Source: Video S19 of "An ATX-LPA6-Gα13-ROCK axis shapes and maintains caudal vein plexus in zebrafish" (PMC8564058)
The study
The authors use mutants, inhibitors and live confocal imaging to test what lysophosphatidic acid (LPA), its producing enzyme autotaxin (ATX) and its receptor LPA6 do in the caudal vein plexus (CVP) of zebrafish embryos.

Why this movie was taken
It is the DMSO (solvent) control for a test of the Rho-kinase inhibitor Rockout. A wild-type embryo was given the ATX inhibitor ONO-8430506 at 25 hours post fertilization (hpf) and DMSO at 35.5 hpf, then injected near the heart at 36 hpf with 500 µM OMPT, a stable LPA6 agonist, mixed with Evans blue dye. Single panel, side view of the tail. Grey is presumably endothelial EGFP (fli1:EGFP) and red presumably Evans blue, which tracks the injected solution. From dorsal to ventral the paper lists intersegmental vessels, caudal aorta and CVP. Stated timing: 5 min, one image every 20 s (the methods say 5 or 20 s; the file's frame count fits 20 s poorly). No clock or scale bar.

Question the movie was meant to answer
Do the tail vessels change after the injection in this control embryo, and if so where and when relative to the dye?

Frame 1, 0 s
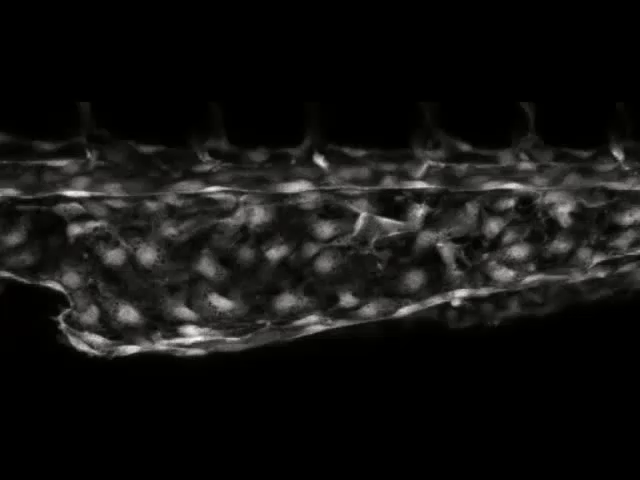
The caudal aorta normally carries blood tailward, and the ventral caudal vein plexus (CVP) returns it through channels that join and divide around tissue pillars. Regularly spaced intersegmental vessels rise from the aorta. ATX makes LPA outside cells. In cultured human endothelium LPA6 acts through Gα13, RhoA and Rho-kinase to build actin stress fibres (PMC4657331), and such actomyosin tension can change cell shape. Because ONO-8430506 blocks ATX, this embryo should be low in LPA, and OMPT tests whether direct receptor stimulation makes the vessels respond. DMSO leaves Rho-kinase active for comparison with Rockout.

At this point the endothelium looks slack and spread. The aorta is a nearly straight tube with a thin, bright floor, but the CVP beneath is a deep, largely undivided compartment. Its endothelial cells are thin sheets, with EGFP strongest where the cell body thickens, probably around and in the nucleus, and faint between. Only a few angular, strut-like cells interrupt it, and a continuous wall bounds it ventrally, with a dimmer band of endothelium just outside that wall toward the tail. Few pillars fits ATX inhibition, though one embryo without an untreated partner cannot prove that cause. No Evans blue is visible in any vessel, so this appears to be the baseline before detectable dye arrives.

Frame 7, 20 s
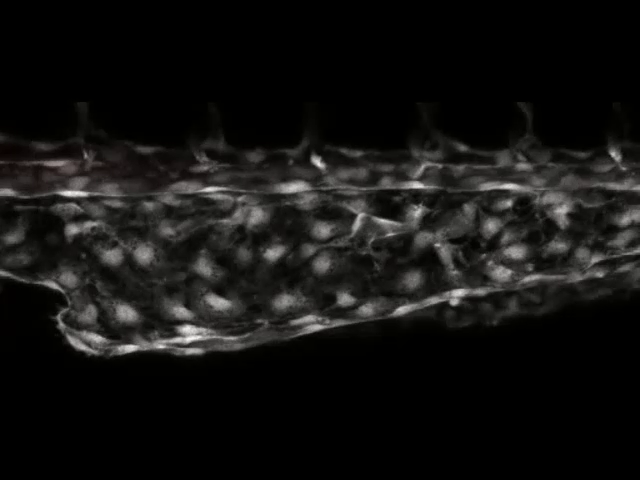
Injected solution has begun to reach the tail through the arterial side. Faint Evans blue appears in the caudal aorta, clearest in the stretch nearest the trunk, on the side of the deep end of the plexus, and weaker tailward. That is the upstream end if flow has its normal tailward direction, so this is probably a dilute first portion arriving with the blood. The CVP shows no convincing dye, as expected if blood must pass down the aorta before returning through the vein. The interval holds a single new image, so how the dye spread within these 20 s cannot be read.

The endothelium has not answered yet. The aortic floor, the CVP's ventral wall, the spread cells and the angular struts all keep their positions and shapes relative to the intersegmental vessel bases. Any OMPT travelling with the dye has probably reached the aortic endothelium at low dose but barely reached the CVP, so this stillness does not yet test LPA6 responsiveness there.

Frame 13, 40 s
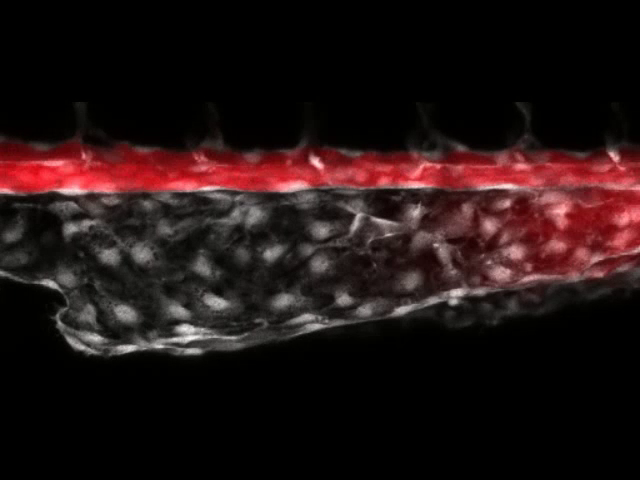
The circulation has carried the injected solution down the caudal aorta and into the return path. Evans blue now fills the aorta, strongest toward the trunk, and has already entered the tailward CVP, fading through the angular struts while the deep trunkward part stays nearly clear. This supports the inferred route: tailward along the aorta, then back through the vein. The pattern appears in one step just after 20 s and then holds as a single image, so the dye's speed cannot be read. The intersegmental vessels carry little or no detectable dye. Dye also reaches a scalloped endothelial border above the aorta's upper bright line, so that border, not the line, is probably its roof.

The CVP endothelium shows no response: spread cells, struts and the ventral wall keep their shapes. The aortic floor near the trunk rises very slightly while its dorsal side stays put, a narrowing of only several percent. Aortic and tailward CVP cells have probably now met OMPT, but LPA6–Rho–Rho-kinase signalling may need longer to build tension, while deep trunkward cells may hardly have been exposed.

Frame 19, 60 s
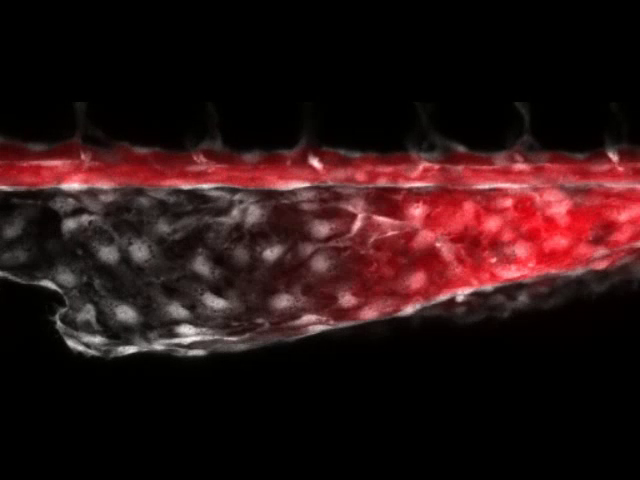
The first strong portion of injected solution is now passing out of the aorta and building up in the vein. Evans blue dims along the caudal aorta while the tailward CVP brightens past it and fills beyond the angular struts. The front moved trunkward by a little more than one intersegmental spacing, with a faint tint ahead of it. The graded edge probably reflects mixing with undyed blood in a wide channel.

The first vessel changes appear. The aorta near the trunk, which met the dye first, is about a fifth narrower than at baseline: its floor rises while its dorsal side and the intersegmental bases stay put. That could be an early contraction, or a fall in arterial pressure after the injection. In the CVP, the ventral wall at the most tailward end rises slightly, by roughly 4-9% of the depth, within about 20 s of dye arriving there. Elsewhere cell bodies, struts and wall keep their shapes, and the deep plexus is if anything a little deeper because its roof has lifted. OMPT acting through LPA6 and Rho-kinase could explain the tailward rise, but it is still small.

Small dark patches among the struts exclude dye and may be tissue pillars or blood cells. Dye ends close to the ventral wall, with only a weak tint in the dim endothelial band beyond it.

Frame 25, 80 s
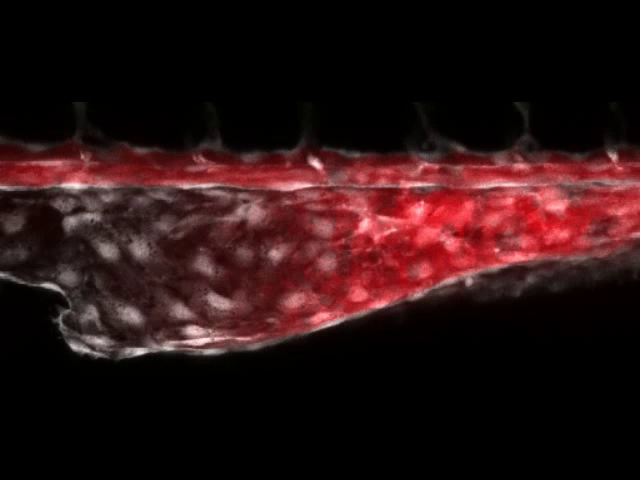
The tailward CVP is now clearly narrowing. Its ventral wall moves toward the aorta, taking very roughly a sixth off the depth in the most tailward stretch and a tenth near the angular struts, while the local aortic floor and intersegmental vessel bases stay nearly put. Ventral cell bodies move dorsally more than mid-depth ones, so the vessel is compressing rather than drifting. The angular strut cell looks more compact.

The region dyed first and most strongly narrows first, 20-40 s after dye entered it. The deep plexus does the opposite: its ventral wall sags slightly and its depth is now about 5% above baseline, as expected if blood squeezed from the tail, or simply slowed on its way to the heart, fills the slack part upstream of the trunk. That fits OMPT acting through LPA6 and Rho-kinase to raise actomyosin tension where it has arrived, though falling venous pressure or tail bending could contribute. A general fall in venous pressure would not by itself fill the deep end.

Meanwhile the aorta dims further, staying narrow near the trunk, and the dye front advances trunkward, tinting the deep plexus. Dye-poor patches become clearer near the tail end. Everything came in one step just after 60 s and then held, so the speed of contraction is unresolved.

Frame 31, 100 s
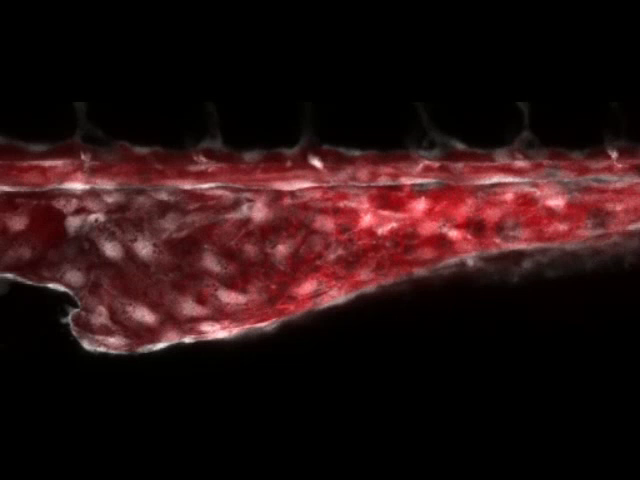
The narrowing of the plexus spreads trunkward, behind the dye. The ventral wall below and just trunkward of the angular struts moves toward the aorta, taking very roughly a sixth off the depth there, and the more tailward stretch narrows further. The deep end, which had filled slightly, stops filling: its ventral edge rises a little, and its rounded trunkward corner pulls tailward. The tailward aorta also begins to move, its floor rising more than the intersegmental bases above it, while the intersegmental bases toward the trunk hold still, so whole-tail drift cannot explain the change.

The mid-plexus met strong dye 20-40 s earlier, similar to the tailward lag, which strengthens a dose-following LPA6–Rho–Rho-kinase response, though tension pulling through neighbouring cells could also spread it. Ventral cells crowd together near the struts. Many of the dye-poor patches there are small, round and alike, about a tenth of an intersegmental spacing across, and lie between the EGFP-bright cell bodies; they are probably unlabelled blood cells excluding dye, while a few larger, fixed ones may be pillars.

Evans blue now tints the whole deep plexus and the trunkward vein while dimming tailward. The shrinking lumen may help push blood trunkward. Again, all changes came in one step just after 80 s.

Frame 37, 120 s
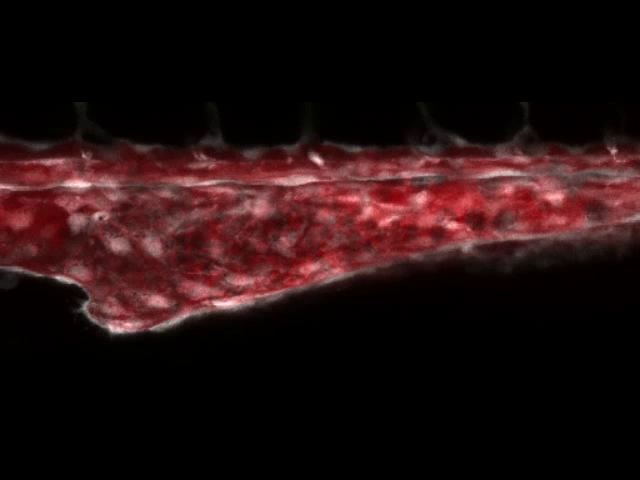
The narrowing now includes the deep trunkward plexus. Its ventral wall rises toward the aorta, taking very roughly an eighth off the depth there, while the stretch below the angular struts loses about a sixth. The trunkward corner also draws tailward, so the endothelium is shortening along the vessel as well as across it. From mid-plexus tailward the aorta and the intersegmental bases are also lifted dorsally, the aortic floor most, so the contracting vein probably pulls on its neighbours and the aorta narrows too. Nearest the trunk the bases hold still.

Deep cells respond 20-40 s after dye tinted their region, repeating the lag seen further tailward. This again favours local OMPT exposure acting through LPA6, Rho and Rho-kinase. Pull from contracted neighbours remains possible, and the Rockout comparison is still needed to implicate Rho-kinase.

Small, round dye-excluding patches now pack the mid-plexus and appear in the deep plexus, roughly twice as many as in the last image. Their uniform, cell-like size and their place between EGFP-bright cells suggest blood cells crowded in the shrinking lumen and outlined by dyed plasma, rather than new pillars. Evans blue fades tailward and evens out along the vein, mostly inside the wall, so visible leakage does not account for the lost depth. The change came in one step just after 100 s, then held.

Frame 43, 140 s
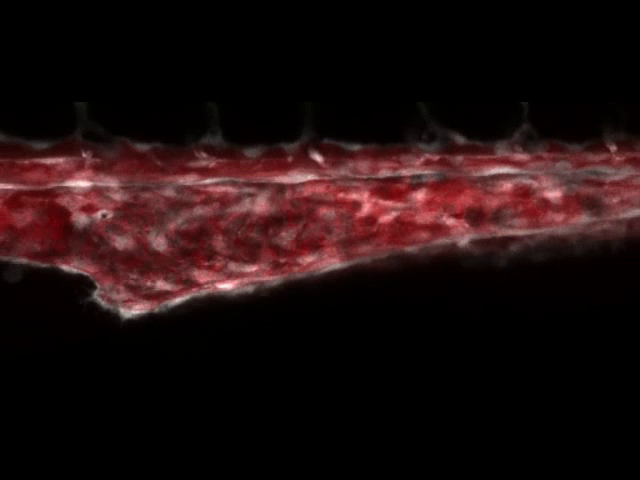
The deep trunkward plexus is now the main site of contraction, while the tailward plexus, which began first, is slowing. Below and just trunkward of the struts, the ventral wall rises again, costing very roughly a tenth of the depth, and the vein beyond the trunkward corner narrows by a similar fraction. Farther tailward, the wall moves only slightly, so contraction there may be nearing a limit set by trapped blood, pillars or crowded cells.

The rounded ventral corner sharpens to a point and draws further tailward, as if tension is pulling the wall taut against an attachment. Fine processes at this corner are probably filopodia or retraction fibres. Ventral cells rise much more than mid-depth cells, so the lumen is still compressing. The aorta is also narrower than at baseline, by about 15-20% along its length, and its mid and tailward stretch is being lifted dorsally. That is less than the loss in the mid and tailward vein. It may contract weakly, lose pressure, or be dragged by the vein; these cannot be separated here.

Evans blue keeps fading tailward and stays mostly within the wall. The change again came in one early step.

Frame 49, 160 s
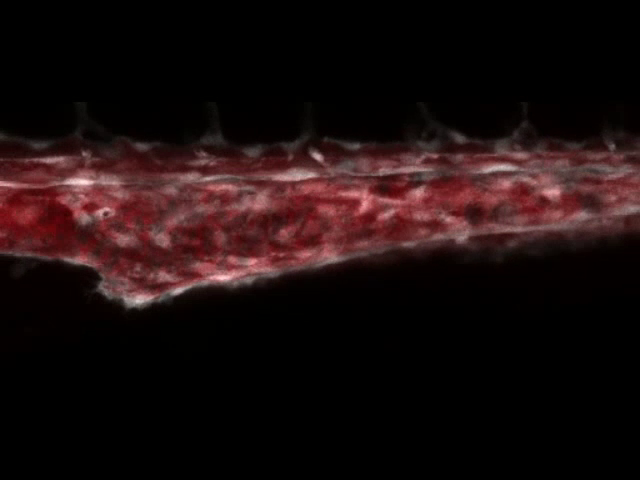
Contraction continues in the deep trunkward plexus but is slowing. The ventral wall there rises again toward the aorta, costing very roughly 5-7% of the depth, against about a tenth in the previous step. The vein beyond the trunkward corner narrows by a similar fraction, while the tailward wall barely moves. The slowdown thus appears in the same tailward-to-trunkward order as the onset, as expected if each region approaches a balance between actomyosin tension and resistance from blood, pillars and crowded cells.

The pointed ventral corner lifts and blunts, leaving a ragged edge with fine processes; probably an attachment is yielding and the membrane is retracting. Ventral cell bodies rise more than mid-depth ones, so the lumen is still compressing from below. The aorta narrows slightly more, to about four fifths of its starting width. The packed pattern of small, round dye-excluding patches in the deep plexus partly persists from the last image, moving with the wall, so the blood cells there probably shift little while plasma passes between them.

Evans blue fades in the aorta and tailward vein but stays strong in the trunkward vein, consistent with washout toward the heart. A faint tint remains in the endothelial band just ventral to the tailward wall; it may be out-of-focus vessel, but slight leakage there cannot be excluded. The change came in one early step, then held.

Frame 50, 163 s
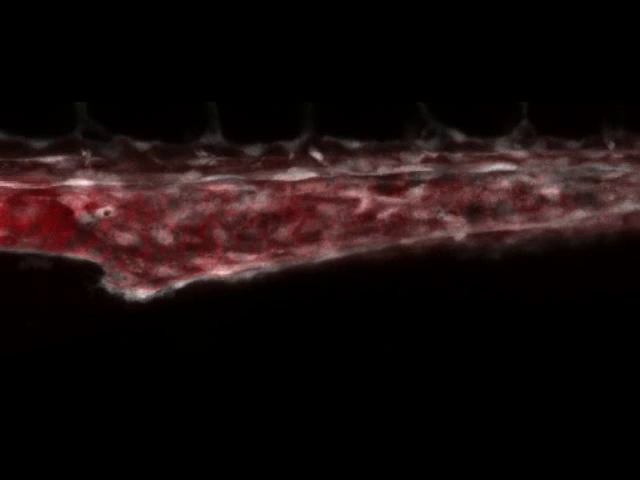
The deep trunkward plexus is still contracting, a little more slowly than in the last step. Its ventral wall rises roughly another 4-5% of the depth and the blunt corner draws slightly tailward, while the vein beyond it narrows by about 5-6%. Ventral cell bodies rise with the wall, but mid-depth cells and the aortic walls stay nearly in place, so the endothelium is still squeezing the lumen from below. The tailward plexus hardly narrows further, yet it does not re-expand.

Evans blue drops sharply in the aorta and fades through the tailward vein but remains strong in the trunkward vein, as expected when cleaner blood follows the bolus. Contraction therefore outlasts peak dye, probably because LPA6–Rho–Rho-kinase tension persists after receptor activation; lingering OMPT could also sustain it. The faint tint at and just ventral to the most tailward wall hardly dims while the adjoining lumen fades, which speaks against out-of-focus lumen and for dye held outside the main flow, by leakage, uptake or a poorly flushed channel.

This is probably one full acquisition interval, so the 3 s label overstates the speed.

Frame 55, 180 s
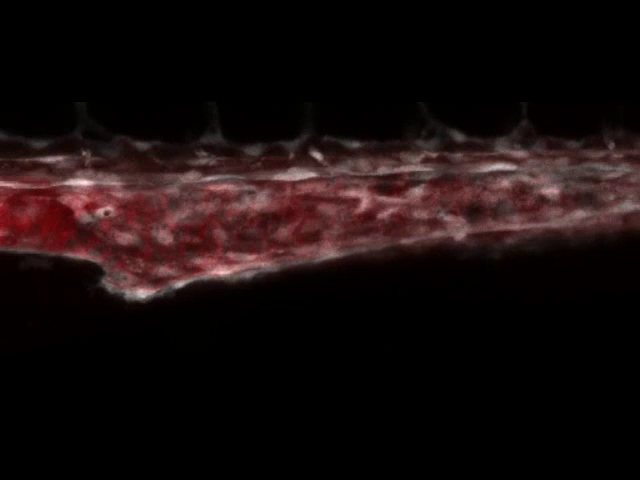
The plexus shows no new response in this interval. The deep trunkward wall, its blunt ventral corner, the endothelial cell bodies and the aortic walls all keep their positions. The fine Evans blue pattern in the vein also stays the same, and moving blood should have reshuffled or diluted it, especially after the clear washout in the last step. The stillness is therefore probably one acquired image held on screen, and does not show that contraction has finished or that flow has stopped.

The state on view is still the narrowed one: the tailward plexus has not re-expanded, and the strongest dye remains in the trunkward vein. Whether LPA6–Rho–Rho-kinase tension is still shortening the deep endothelium, or is only holding it against blood and tissue resistance, has to wait for the next new image.

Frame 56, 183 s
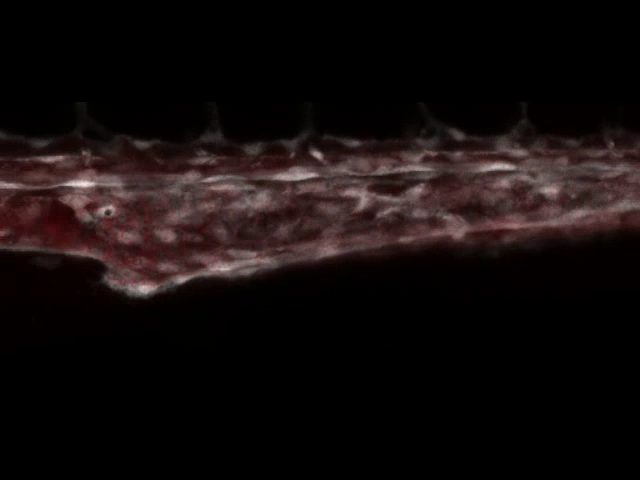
The deep trunkward plexus is still contracting, though more weakly. The ventral wall near the blunt corner rises roughly another 4-5% of the depth and the corner shifts slightly tailward. The vein beyond it narrows by only a few percent. Ventral cell bodies rise with the wall, while mid-depth cells and aortic walls barely move, so tension is still lifting the floor. The tailward plexus stays narrow.

The main change is washout: Evans blue falls sharply through the plexus and now in the trunkward vein, its last strong reservoir, as the bolus passes toward the heart. Flow clearly continues, supporting the held-image reading at 180 s. Contraction without relaxation after peak dye fits sustained LPA6–Rho–Rho-kinase tension, although dye loss does not show that OMPT has left its receptors.

The band ventral to the tailward wall stays comparatively tinted as the lumen clears, weakening my earlier out-of-focus-vessel reading; slight leakage or a slow channel remains possible.

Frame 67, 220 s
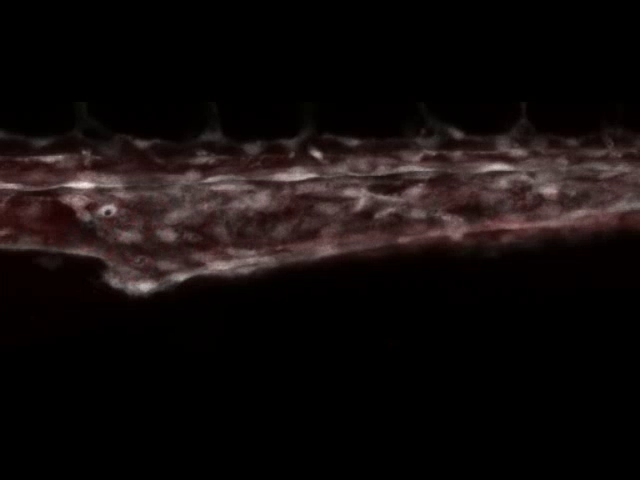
The plexus is approaching a narrowed steady state, with only a small remainder of contraction at its deep trunkward end. The ventral wall around the blunt corner rises roughly another 3% of the depth, less than in the last step. The vein beyond the corner and the tailward plexus nearly hold their width, and the struts and mid-depth cell bodies hardly move. The endothelium is probably close to balancing actomyosin tension against blood pressure, pillars and crowded cells. The vein does not re-expand, so its tension appears to be maintained, although whether OMPT still occupies LPA6 cannot be seen. The aorta behaves differently: over the last two images it has regained roughly a third to a half of its lost width, so its narrowing is more transient than the vein's, perhaps because arterial pressure is recovering.

Washout continues: Evans blue drops through the deep plexus and trunkward vein, so blood still moves through the narrowed channels. The band along the tailward ventral wall keeps its tint and is now among the most strongly dyed places. That further favours dye retained outside the main flow, through slight leakage or a slow channel, over out-of-focus lumen. All change came in one step just after 200 s.

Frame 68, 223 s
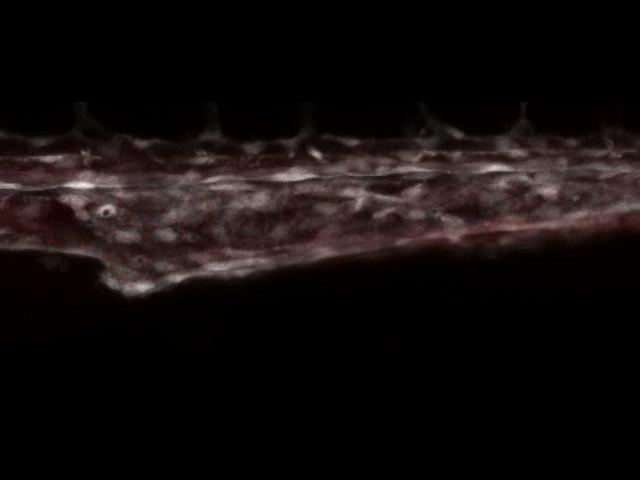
The plexus has stopped narrowing and has begun, barely, to widen. From the deep end to the tailward stretch the ventral wall lies slightly lower, adding 2-3% to the depth in mid-plexus and tailward and almost nothing at the blunt corner, which eases trunkward. The intersegmental bases and aortic floor stay put, so drift is unlikely, but each shift is only just measurable. Each earlier step lifted this wall less than the one before, so actomyosin tension has probably come into balance with blood pressure, pillars and crowded cells, and pressure may now be gaining slightly. Most tension must still be present, because the vein remains far narrower than at the start. The aorta has regained more than half of its lost width.

Blood continues to carry the bolus away: Evans blue drops again in the aorta, deep plexus and trunkward vein, so the narrowed channels remain open. The shape thus outlasts most of the dye, though OMPT may persist on LPA6. Dye now stands out most along the tailward ventral wall and faintly at a few mid-depth spots nearby. Besides slight leakage or a slow channel, uptake is possible: endothelium of the caudal vein scavenges blood-borne particles in other zebrafish work (PMC9665412).

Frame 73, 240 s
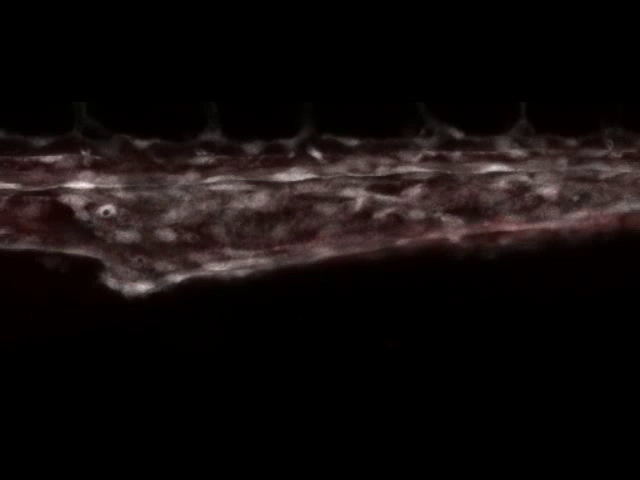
The plexus shows no new response: the ventral wall, blunt corner, endothelial cell bodies, struts and aortic walls all keep their positions, and the vein stays narrowed along its whole visible length. Evans blue also keeps essentially the same distribution, faint in the aorta and plexus and strongest along the tailward ventral wall. Its slight softening in the plexus at the end is too small to separate from video compression. Because each earlier new image showed clear washout, this is probably one acquired image held on screen.

The interval therefore cannot show whether actomyosin tension is steady or falling, and it adds no independent evidence for the very slight widening at 223 s, which rests on a single new image. If LPA6–Rho–Rho-kinase signalling is fully sustained, the next image should show the ventral wall at the same level with less circulating dye; relaxation would let the wall descend further as the vein refills.

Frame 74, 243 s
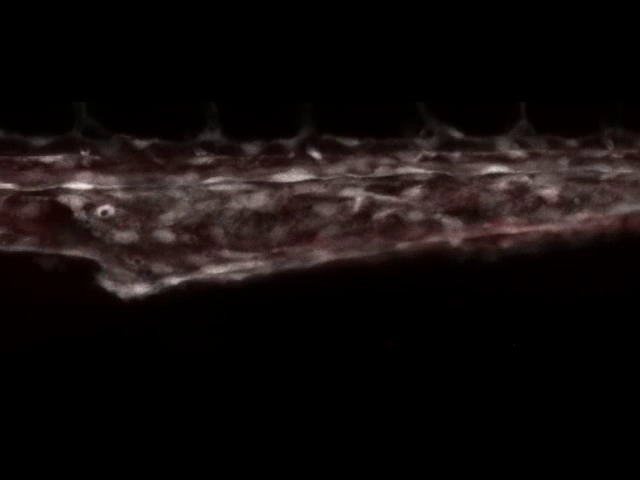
The plexus remains contracted, but it is now yielding along much of its length. The ventral wall descends by roughly 3-4% of the depth in mid-plexus and below the struts, and slightly less tailward. At the blunt corner it descends by about 2-3% and the corner eases trunkward, reversing the direction of contraction. Ventral cell bodies move down with it, while the intersegmental bases, aortic walls and mid-depth cells hardly descend, so whole-tail drift is unlikely. This continues the very slight widening at 223 s. Blood pressure may be gaining a little on falling actomyosin tension, or the wall may be creeping under sustained tension. The vein beyond the corner stays narrow and the rest has regained only a small part of its lost depth, so most of the LPA6–Rho–Rho-kinase response persists.

Evans blue no longer falls clearly: a faint, fairly even tint remains in the aorta and vein, suggesting dilute dye is recirculating. It still stands out along the tailward ventral wall, consistent with local retention.

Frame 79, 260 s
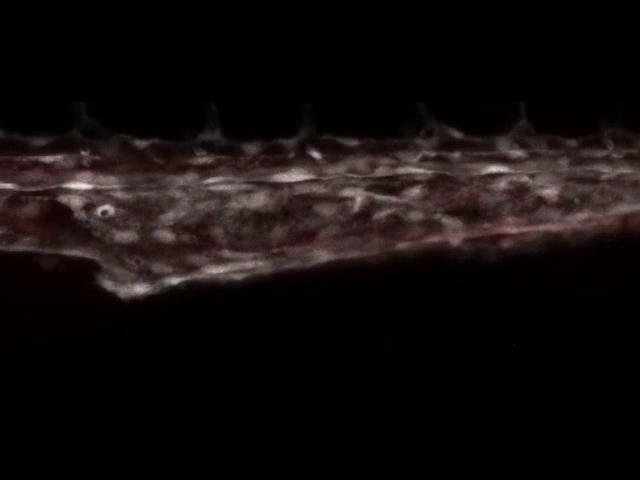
The plexus shows no new response: the blunt ventral corner, ventral cell bodies, angular struts and aortic walls all keep their positions, and the vein stays narrow along its visible length. Evans blue also keeps its distribution, a faint tint in the aorta and vein and a stronger line along the tailward ventral wall. Even the fine dye texture inside the lumen is unchanged, although flowing blood should reshuffle it, so this is probably one acquired image held on screen rather than arrested flow or a truly fixed vessel.

The slight descent of the ventral wall at 243 s is therefore neither confirmed nor reversed, and it still rests on small shifts in two new images, though they agree from the deep end to the tailward plexus. If actomyosin tension is falling, the next image should show the wall lower again, with the vein refilling. If the wall had only crept or settled under sustained LPA6–Rho–Rho-kinase tension, it should stay near its present level.

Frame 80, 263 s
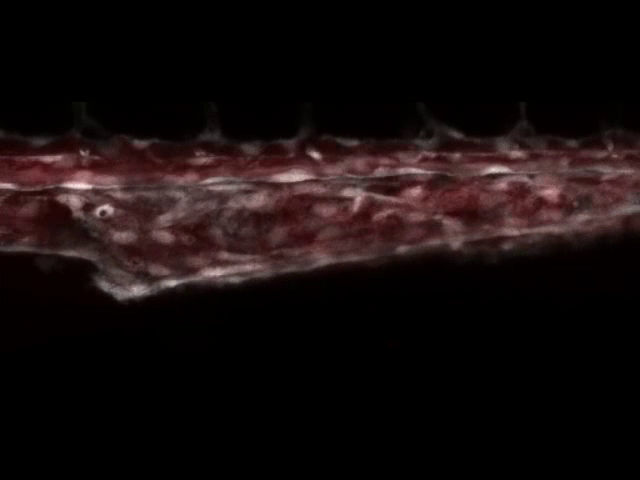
The narrowed plexus is yielding a little more, just as a second wave of dyed blood arrives. The ventral wall below and tailward of the angular struts descends by roughly 3-5% of the depth, and the deep blunt corner eases slightly trunkward. The aortic wall stays put and the struts hardly descend, so the lumen is widening from below. This continues the easing seen at 243 s, yet most of the narrowing persists. Falling actomyosin tension could explain it, as could higher filling pressure pushing on a still-tense wall.

Evans blue rises sharply in the aorta and tailward plexus, less in the deep plexus, echoing the first arrival. Recirculation or renewed release from the injection site is likely; any accompanying OMPT could trigger another contraction after a lag.

The tailward ventral wall keeps its faint tint: it no longer stands out only because the lumen beside it has brightened. It neither faded with the lumen earlier nor rises with it now, which fits dye held outside the main flow, by slight leakage or uptake into the wall, better than a channel flushed by new blood.

